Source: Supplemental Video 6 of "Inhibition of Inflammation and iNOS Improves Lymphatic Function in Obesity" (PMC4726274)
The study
The authors compare lean mice with mice made obese by a high fat diet, and test how inflammation and the enzyme iNOS (inducible nitric oxide synthase) relate to lymphatic function. Some animals received 1400W, a selective iNOS inhibitor (10 mg/kg/day, intraperitoneal, 10 days); controls received PBS.

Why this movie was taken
It is one of four representative videos (lean or obese, control or 1400W). By the order listed, this one is a lean male C57BL/6 mouse treated with 1400W; nothing in the frames labels the group. Indocyanine green (ICG), a near-infrared dye taken up selectively by lymphatic vessels, was injected into the skin of the right distal hind paw; the injection site is at the top right. Single greyscale panel; bright signal is ICG, including in hindlimb lymphatic collectors. The mouse is anaesthetised. Imaging began 20 min after injection, one image every 8 s for 30 min; only the last 20 min were quantified. No scale bar or printed clock.

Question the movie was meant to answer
Does ICG intensity in the collecting vessels fluctuate over time in this animal, and if so where and how often?

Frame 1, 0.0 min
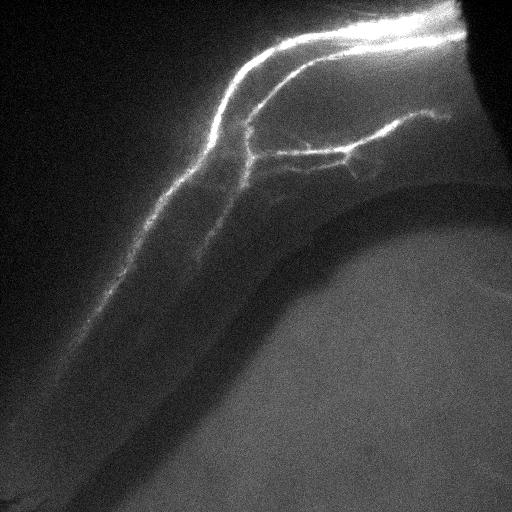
The collecting lymphatics of this hindlimb are carrying ICG away from the paw, so dye absorbed from the interstitium by initial lymphatics has already reached the collectors. A strongly filled main collector leaves the injection site and bends up the limb. A second collector runs beside it and meets a branching side vessel at a junction, then continues proximally. Signal fades along both proximal courses, either because less dye is there or because the vessels run deeper.

In collectors generally, valves divide the vessel into lymphangions, whose muscle cells depolarise, admit calcium and contract, pushing lymph one way. Endothelial eNOS releases NO in brief, flow-dependent pulses that help the muscle relax and refill. In inflamed tissue, iNOS in perilymphatic leukocytes can flood the wall with NO, blunting that rhythm. 1400W blocks this source; in a lean mouse, presumably with little iNOS, it probably changes pumping little, making this animal a control for the drug itself.

The network is now filled and continuous, apart from a dimmer stretch where the side branch joins the second collector. That stretch could be a lymphangion caught emptied, or simply a narrower or deeper segment. One frame cannot show pumping; repeated local brightening and dimming would.

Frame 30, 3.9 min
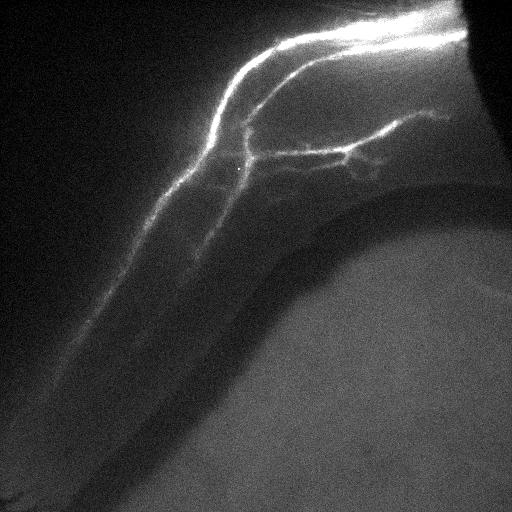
Both collectors are already beating. Beyond its bend, the main collector empties at 0.3, 1.5, 2.3 and 3.5 min, and more weakly at 2.9, refilling each time. Five emptyings 30 to 70 s apart make rhythmic muscle contraction more likely than lulls in dye supply, especially as the column at 1.5 min pinches into bright beads right after its fullest moment at 1.3. The wider tissue does not brighten and dim with it, so a change in illumination is unlikely. A long stretch empties within one or two frames, so its lymphangions are probably coupled. It is now refilling. Near the paw the signal is saturated and could hide similar pulses.

The second collector's segment proximal to the side-branch junction empties at 0.3 and 2.1 min, and weakly at 2.8. At 3.6 the junction segment and the adjoining end of the side branch narrow instead, and the stretch feeding the junction thins to a thread by 3.7. Fine links between the two collectors light at 0.3 and 3.6, so contraction may push some lymph into them. The dim stretch just before the junction also varies, thinning further at 1.5 and 3.7 min, so it is at least partly a contracting, variably filled segment and not only a narrow or deep one.

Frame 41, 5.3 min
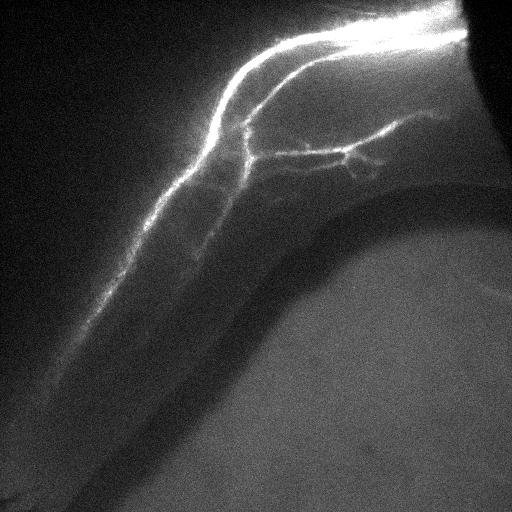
Each collector contracts more than once in this interval, on a separate schedule. The second collector's segment proximal to the side-branch junction collapses to a thread at 4.1 min while the junction segment stays full and ends abruptly, probably at a closed valve holding lymph upstream while the next lymphangion contracts. It refills by 4.3. At 5.1 min the pattern differs: the junction segment itself narrows and dims, along with the adjoining end of the side branch and the stretch beyond, so the contraction now includes the junction. These two emptyings are about 55 s apart, and no other emptying falls between them.

The main collector is full at 4.1 min but contracts by 4.3, as the second collector refills. It contracts again at 4.9 to 5.1, first pinching into beads beyond the bend, then refills strongly by 5.3. Separate pacemakers would explain why the two vessels emptied apart at first and nearly together later.

Two sets of fine vessels light at different moments. The plexus beside the main collector brightens at 4.3 and 4.9 min, when the main collector empties. The links between the collectors are clearest at 5.1, when the second collector empties. Contraction may push some lymph into these side routes, though flow direction is unresolved.

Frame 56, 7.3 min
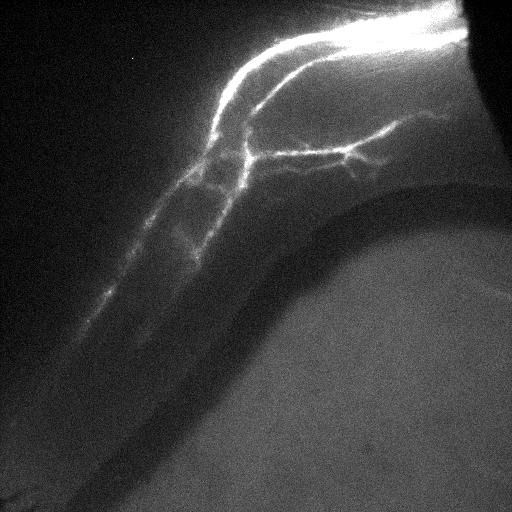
The main collector contracts about every half minute: its column beyond the bend empties at 5.5, 6.0, 6.5 and 7.3 min and refills between, most strongly just now. At 6.0 it pinches into a thin, beaded line. Narrowing of the column itself favours muscle squeezing the wall over a mere lull in dye supply; the bright beads left behind may be lymph held at valves.

The second collector keeps its own rhythm. Its segment proximal to the junction collapses to a thread at 5.7 and again, less completely, at 6.5 min, with the junction distended and ending abruptly each time, as at 4.1. It is well filled now, with dye reaching farther proximally, while the stretch just before the junction thins, consistent with lymph passing onward.

The plexus beside the main collector lights with that vessel's emptying at 6.0, 6.5 and 7.3. The links between the collectors show at 5.7, when only the second collector is empty, and are brightest at 6.5, when both are. The two sets of collaterals may therefore be filled by different vessels, the plexus by the main collector and the links mainly by the second, although the links are also faintly visible now with only the main collector emptied.

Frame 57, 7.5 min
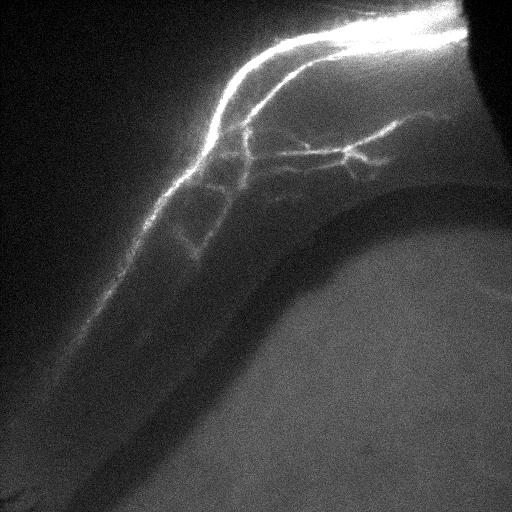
The two collectors swap phase within 8 s: the main collector refills while the second one empties. The main collector's thin, beaded line beyond the bend becomes a broad, continuous dye column, as expected if its muscle relaxes and the lymphangions take in lymph from upstream. Meanwhile the second collector dims and narrows from the side-branch junction proximally, and the adjoining end of the side branch empties with it. Contraction there is the likely cause, and it includes the junction segment, as at 5.1 min. These opposite changes rule out a shared change in illumination and strengthen the case for separate pacemakers.

Just upstream, the second collector's feeding stretch brightens and the gap before the junction, thin one frame ago, fills. That again fits a segment that empties and refills rather than a fixed narrow or deep one. Because this gap thinned one frame before the junction did, contraction may have travelled along the vessel in the direction of flow. Lymph may now be queuing there to refill the contracted segment.

The plexus beside the main collector fades as that vessel refills, but links between the collectors stay lit and another appears near the junction. Only the second collector is emptied now, so it is the more likely source of lymph in the links, though the flow direction is unseen.

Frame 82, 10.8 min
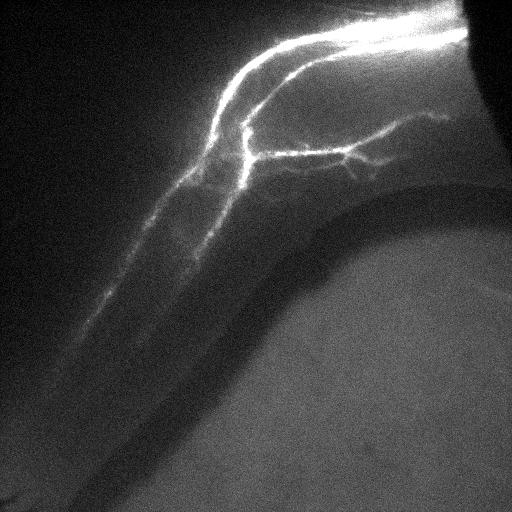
The second collector passes lymph from one segment to the next on a fairly steady rhythm. Its segment proximal to the junction collapses at 8.3, 8.9, 9.7 and 10.5 min, roughly every 40 to 50 s, with a distended junction that ends abruptly at a probable closed valve. After the 8.9 emptying, the junction segment and the end of the side branch narrow at 9.1, as the stretch just proximal regains dye. The downstream lymphangion therefore contracts first, and the junction then ejects into it as it relaxes. It has refilled once more by 10.8.

The main collector empties at 7.9, 8.4, 8.9 and 9.7 min, refills, and is thin again now at 10.8. Its intervals have lengthened from about 30 s to about 60 s across this stretch. The two vessels contract almost together at 8.9 and 9.7 but apart at 7.5 and 10.5, so they drift in and out of step, which fits independent pacing.

The fine vessels beside the junction light at 7.5 and 9.1, when the junction segment is emptied. The links between the collectors flash brightly at 8.9 and 9.7, when both vessels contract, but stay faint now despite the main collector's emptying, so its contraction alone does not fill them well.

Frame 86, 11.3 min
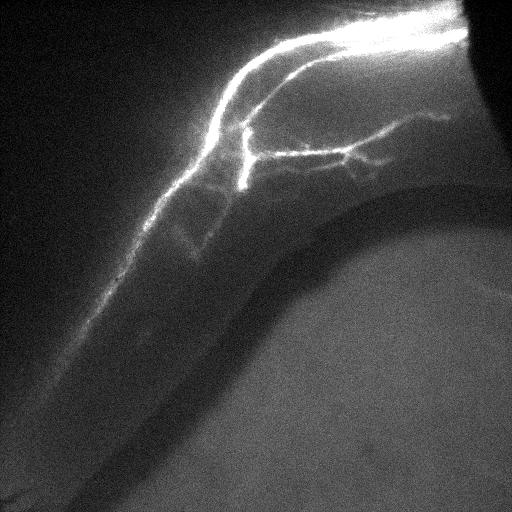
The second collector ejects lymph quickly, while the main collector refills more slowly. The second collector's segment proximal to the junction stays filled until 11.2 min, then collapses to a faint thread by the next frame, 8 s later, and the dim trail beyond it is nearly lost. Contraction probably drove that lymph proximally. The junction segment stays distended and ends abruptly where it did at 9.7, strengthening the case for a closed valve there preventing backflow.

The main collector changes from a thin, beaded line to a continuous column over about 24 s, then brightens sharply as the other empties. Its stretch upstream near the bend brightens too, so a bolus from the distal limb fits better than lymph shunted across alone.

The plexus beside the main collector fades with refilling, but two links between the collectors sharpen at 11.3. The second collector's contraction is a plausible source, though higher filling of the main collector could contribute; flow direction remains unresolved.

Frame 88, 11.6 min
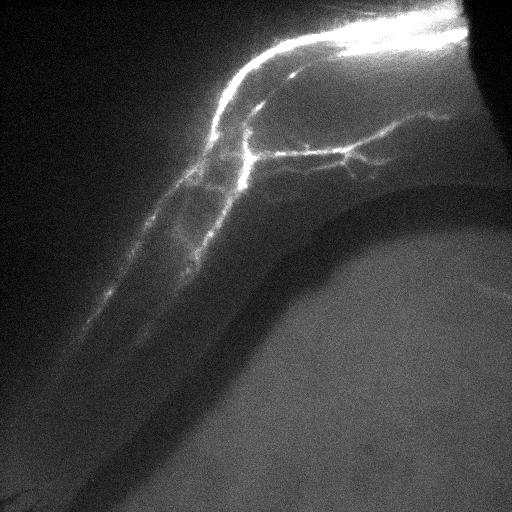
The collectors swap phase again: the second collector refills and the main collector contracts. At 11.5 min ICG crosses the abrupt end of the junction segment and brightens the thread beyond it. By 11.6 that segment is filled and dye reaches farther proximally, so the probable valve there has likely opened. The stretch feeding the junction breaks into separated beads in the last 8 s, suggesting it contracted and sent lymph onward.

The main collector is still filled at 11.5, but is thin and beaded beyond the bend one frame later. It was last emptied at 10.8 and stayed filled in between, so this cycle lasted about 48 s, within the range of its earlier ones.

The links between collectors fade at 11.5 while the main collector is full, which weakens high filling as their cause. They return at 11.6, along with the plexus, as the main collector and the second collector's feeding stretch contract together, so this moment cannot separate the two sources. The second collector's proximal segment began refilling first, so it needs no lymph shunted from the main collector to start.

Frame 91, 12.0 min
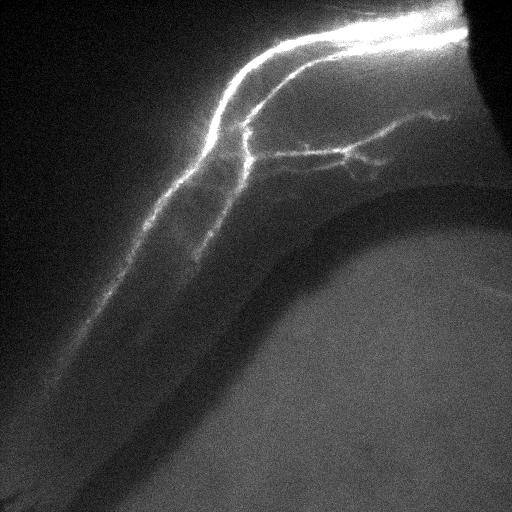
The second collector now contracts in sequence along its length. Its feeding stretch had emptied into beads at 11.6 min. By 11.7 that stretch has refilled into a continuous column, while the distended junction segment has narrowed and dimmed, along with the adjoining end of the side branch. Excitation spreading from one lymphangion to the next would explain this, as would stretch from the incoming lymph triggering the next contraction. The junction and side-branch end partly refill by 12.0. Dye beyond the junction fades rather than advancing, so the ejected lymph's destination is not visible; it may have moved on between frames or into a deeper course.

The main collector relaxes and refills within 8 s, then fills further proximally through 12.0. Its slower refilling around 11.3 was therefore not a fixed property.

The links between collectors persist at 11.7, when the main collector has already refilled but the junction is empty, then fade as the junction refills. This favours the second collector as a contributor, though slow clearance of lymph trapped earlier is also possible.

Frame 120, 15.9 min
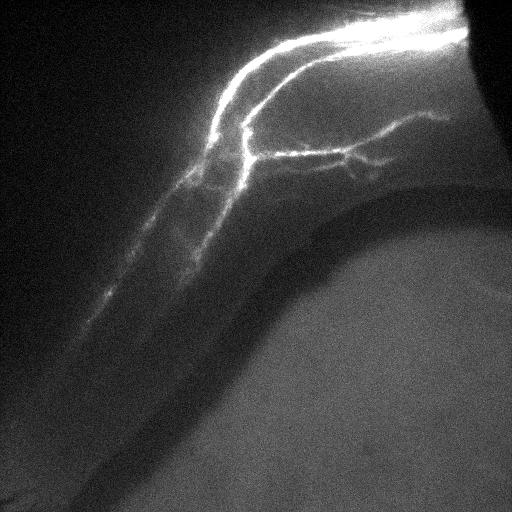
Both collectors keep a rhythm of roughly one beat a minute. The second collector's segment proximal to the junction empties at 12.3, 13.1, 13.9 and 15.2 min. At most of these the junction segment is distended and ends abruptly, with only a thread beyond. The stop recurs in one place, as expected of a valve that closes while the next lymphangion contracts, then opens to refill it. After the 13.1 emptying, the junction segment and side-branch end narrow by 13.3 while the stretch beyond refills, so the junction has ejected into its relaxing neighbour. The pause from 13.9 to 15.2, about 80 s, is longer than most so far.

The main collector empties at 12.4, 13.1, 14.1 and 15.1, then strongly at 15.9, about 40 to 60 s apart. At 15.9 its narrowing reaches back to the end of the bend, where the upstream column stops at a bright bulge, probably another closed valve, and the plexus lights up.

The links between collectors flash most strongly at 13.1, when both vessels contract. They also sharpen at 13.9 and 15.2, when the second collector's proximal segment is empty and the main collector is filled or refilling. This strengthens the case that the second collector feeds them, though flow direction remains unseen.

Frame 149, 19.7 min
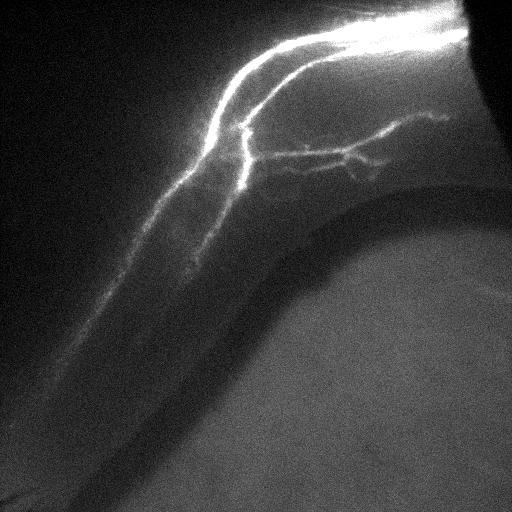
The second collector keeps a steady beat while the main collector pauses. The second collector's segment proximal to the junction empties at 16.3, 17.2, 18.3 and 19.3 min, about 55 to 65 s apart, each time with a distended junction, its usual abrupt end and only a thread beyond. Lymph refills that stretch after each emptying, as an opening valve would allow. The links between the collectors sharpen at 17.2 with the main collector filled, further supporting the second collector as their source.

The main collector refills by 16.5, when ICG runs continuously past the bulge at the end of the bend, as expected if the probable valve there reopened. It then contracts strongly at 16.8 and again at 17.7, when its column breaks into beads and the plexus lights. After that it refills only partly and stays thinner than before for about two minutes, as a smooth, continuous column without another strong emptying. Slower pacing with raised muscle tone, or less lymph arriving from upstream, could each explain this.

The side branch thins and dims gradually from 18.3 to 19.7 along its stretch next to the junction, while the junction stays full. A decline spread over more than a minute fits falling inflow or slow constriction better than a single beat.

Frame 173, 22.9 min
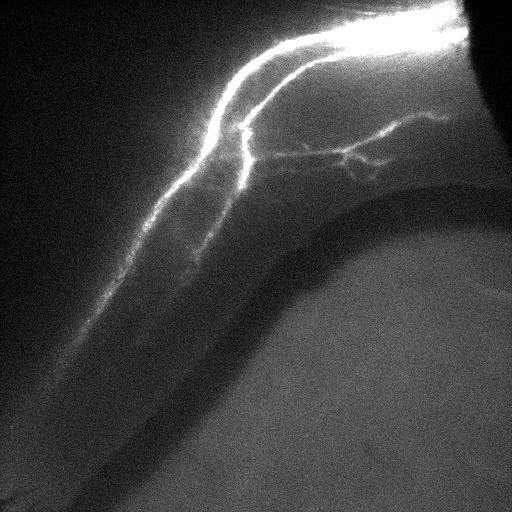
The main collector ends its two-minute pause. A bolus brightens it sharply at 20.0 min and it contracts at 20.1, its column breaking into beads. It contracts again at 21.7, about 95 s later, recovers by 22.4 and is strongly filled at 22.9. Its beats are now much farther apart than in the first ten minutes.

The side branch refills by 20.3 min, starting with the main collector's beat. The second collector's junction segment then distends and ends abruptly in its usual place at 20.8 as the stretch beyond thins. That stretch regains dye by 21.3 and collapses more completely at 22.0, again with the junction full, before refilling within about 16 s. These emptyings are about 70 s apart, so this vessel too has slowed a little.

The branch fades gradually from 20.9 to 22.4 min, as does its finer side vessel, while the junction stays full. That slow loss fits falling inflow better than one contraction.

Links between the collectors are faintly visible at 20.8, with the second collector emptied. They do not clearly rise when the main collector empties at 21.7 to 21.9, so the second collector remains their likelier source.

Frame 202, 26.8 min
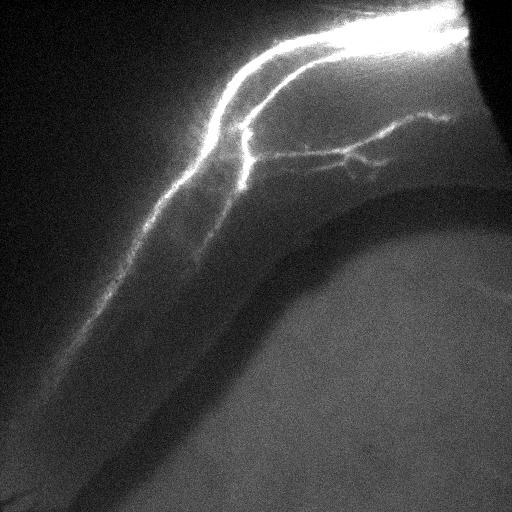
Both collectors keep contracting forcefully but less often. The main collector fills brightly at 23.0 min and pinches into beads at 23.2, contracts again at 24.4 with the plexus lit, then goes nearly two minutes before its deepest emptying so far, at 26.3, when only a thin, beaded line remains beyond the bend. It is refilled by 26.5 and full now. The beats are about 70 to 115 s apart, so the rhythm has slowed without the strokes weakening.

The second collector's stretch beyond its probable valve empties at 23.2. At 23.5 the junction segment narrows as that stretch fills and dye reaches farther proximally, as if the junction ejected through the opened valve. The stretch collapses again at 24.0, with the junction distended and ending abruptly, then stays filled for more than two minutes until it thins at 26.7. At 26.8 it is recovering, still thin but continuous, behind a full junction.

Links between the collectors light at 24.0, when the second collector is empty and the main collector filled, and are otherwise faint. The side branch brightens again by 23.6, though not to its earlier level, so its fading was a temporary lull or slow constriction, not exhaustion of its dye supply.

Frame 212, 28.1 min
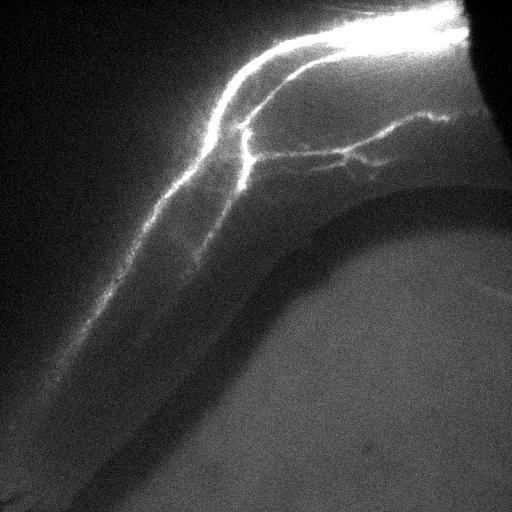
Both collectors are quiet, staying filled without a strong contraction for about 80 s. No frame in this interval shows either one empty. The main collector last contracted at 26.3 min and the second at 26.7, so both are now in long pauses; around 11 to 12 min each had emptied and refilled within a similar span. Strokes were still deep at 26.3, so less frequent beating fits better than failing muscle. Lower filling pressure could slow the pacemakers, since lymphatic contraction frequency rises with pressure in isolated vessels (PMC7600536). Cooling, deeper anaesthesia and natural variability are also possible, and one animal cannot tie this to 1400W.

The second collector still passes some lymph onward. Its feeding stretch narrows gradually from about 27.1 min, while the junction segment stays distended and the stretch beyond the probable valve regains a little dye, reaching slightly farther proximally. That slow, partial narrowing suggests a mild rise in muscle tone or reduced inflow rather than a full ejection. The main collector holds a smooth column, without beaded collapse, and the links stay faint.

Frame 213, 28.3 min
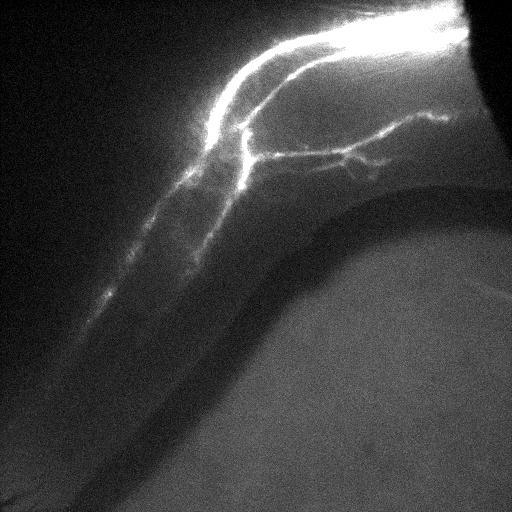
The main collector contracts strongly, ending a pause of two minutes. Within 8 s, its smooth dye column collapses beyond the bend into a thin, beaded line, and dye at the proximal end of its visible course nearly disappears. Emptying along this whole length in one sampling step suggests that excitation spread quickly through coupled lymphangions, though the order is unresolved. The upstream column stays full, widens and stops at the end of the bend, as at 15.9 min, supporting a closed valve there that prevents backflow.

The muscle can therefore still eject forcefully after the long pause: this vessel has slowed its beat rather than lost its stroke.

The plexus beside the main collector lights up again. The second collector stays filled at its junction and just beyond, so it was not contracting strongly. That favours the main collector as this plexus's source, although the flow direction is still unseen. The two vessels again act independently.

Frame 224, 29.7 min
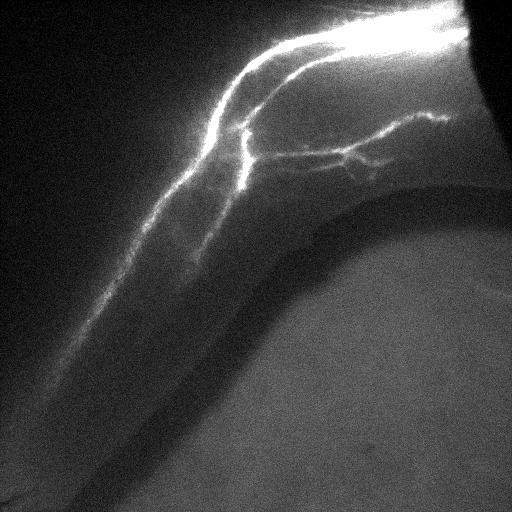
The main collector relaxes and refills after its strong beat. By 28.5 min the beaded line is a continuous ICG column again, running past the end of the bend, so the probable valve there has reopened. The upstream column narrows as this happens, suggesting that lymph held behind the valve supplied the refill. Dye then reaches farther proximally through 29.7 min, and the plexus fades, as after earlier beats.

No frame shows another collapse for about 70 s. With the two-minute pause before 28.3, this supports long gaps between strong beats, slower than the roughly 50 s cycle near 11 min.

The second collector's stretch beyond its probable valve thins at 29.5, its first emptying since 26.7, and partly recovers by 29.7 while the junction stays distended. The stretch nearest the valve keeps some dye and the part farther proximally nearly loses it, consistent with a partial ejection. The adjoining side branch dims again, probably from reduced inflow. Both collectors therefore still fluctuate, independently and at long intervals; this animal alone cannot show what 1400W contributes.

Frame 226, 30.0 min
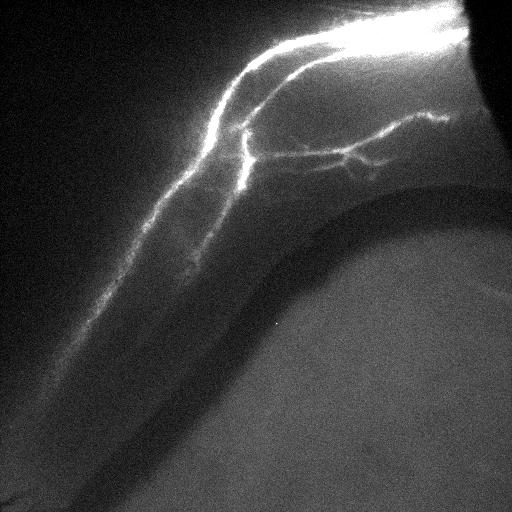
Both collectors finish the recording filled and between strong beats, and little changes in these last 16 s. The second collector's stretch beyond its probable valve keeps refilling: its dye thread becomes slightly fuller and reaches a little farther proximally, while the junction segment stays distended. Lymph is therefore probably passing forward through a partly open valve as the next lymphangion relaxes, completing the recovery from the partial ejection at 29.5 min. The side branch stays thin next to the junction, so inflow from it probably remains low.

The main collector holds a continuous ICG column, with no collapse since its beat at 28.3 min, about 100 s ago. That extends the pause and fits a slower pacemaker late in the session, though anaesthesia, cooling or reduced filling could each contribute. The fluctuations have been clearest beyond the bend in the main collector and just proximal to the second collector's junction. No single rate describes them, because the beats came about every 40 to 50 s early on and are now more than a minute and a half apart.

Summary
Collecting lymphatics carry lymph away from the paw through muscular segments separated by valves. Here ICG already filled two collectors and a side branch at 0.0 min. The main collector emptied about 30 times beyond its bend and refilled each time, often pinching into a beaded line (6.0, 11.6, 16.8, 23.2, 26.3 and 28.3 min). Muscle contraction explains this better than a lull in dye. The second collector emptied about 28 times just proximal to its side-branch junction, drifting in and out of step with the main collector (apart at 7.5, together at 8.9 and 13.1), so pacing is probably separate. At many of its emptyings the dye column stopped abruptly at one place (4.1, 8.3, 11.3, 16.3, 22.0 and 24.0 min), then crossed it, as a closing and opening valve would allow. Several times the junction segment itself then narrowed and passed lymph on (9.1, 13.3 and 23.5). Both vessels beat less often as the session went on, but the main collector still emptied almost completely at 26.3 and 28.3 min. Both ended filled.

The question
Yes: ICG intensity fluctuates repeatedly in both collectors, most clearly in the main collector beyond the bend and in the second collector just proximal to its junction. In successive ten-minute blocks the main collector emptied about 15, 9 and 6 times and the second about 12, 10 and 6 times. That makes about 15 and 16 emptyings in the final 20 min, or 0.8 per minute. Typical intervals lengthened from 36 to 48 s at first to 72 to 96 s at the end, with main-collector pauses of about two minutes (17.7 to 20.1, 24.4 to 26.3 and 26.3 to 28.3 min). Images 8 s apart could hide brief beats, and saturation hides fluctuations near the paw. The paper's video listed as the lean untreated control also pulses, with roughly 25 to 30 dips per vessel in the same 20 min, but its vessels differ and one animal per group cannot show what 1400W contributes. In another model, a selective iNOS inhibitor raised lymphatic contraction in inflamed mice but not in healthy littermates (PMC4789262).

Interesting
1. The collaterals fall into two sets. The plexus beside the main collector lights when that vessel empties and hardly responds to the second collector alone. The links between the collectors brighten mainly when the second collector empties, and most when both do (6.5, 8.9 and 13.1 min). They could act as overflow paths during contraction. I am fairly confident of the timing, but flow direction is unseen. A tiny bolus in one collector with faster imaging would test this.

2. The second collector's junction segment brightened and widened over the first 10 min and then stayed full, while the adjoining branch faded only after about 18 min. Accumulating dye, which also saturates part of this segment, could explain it; rising outflow resistance is another possibility. My confidence is low. Diameter and pressure measurements would separate these.

3. Both collectors slowed without the main collector's strokes becoming shallower. Falling filling pressure is plausible, because contraction frequency rises with pressure in isolated lymphatics (PMC7600536), but cooling and anaesthesia are uncontrolled here. Emptying of a long stretch within one frame fits rapid conduction through muscle cells coupled by gap junctions (PMC7600536). Fast calcium imaging at controlled temperature and anaesthesia, with gap-junction blockade, would test both.

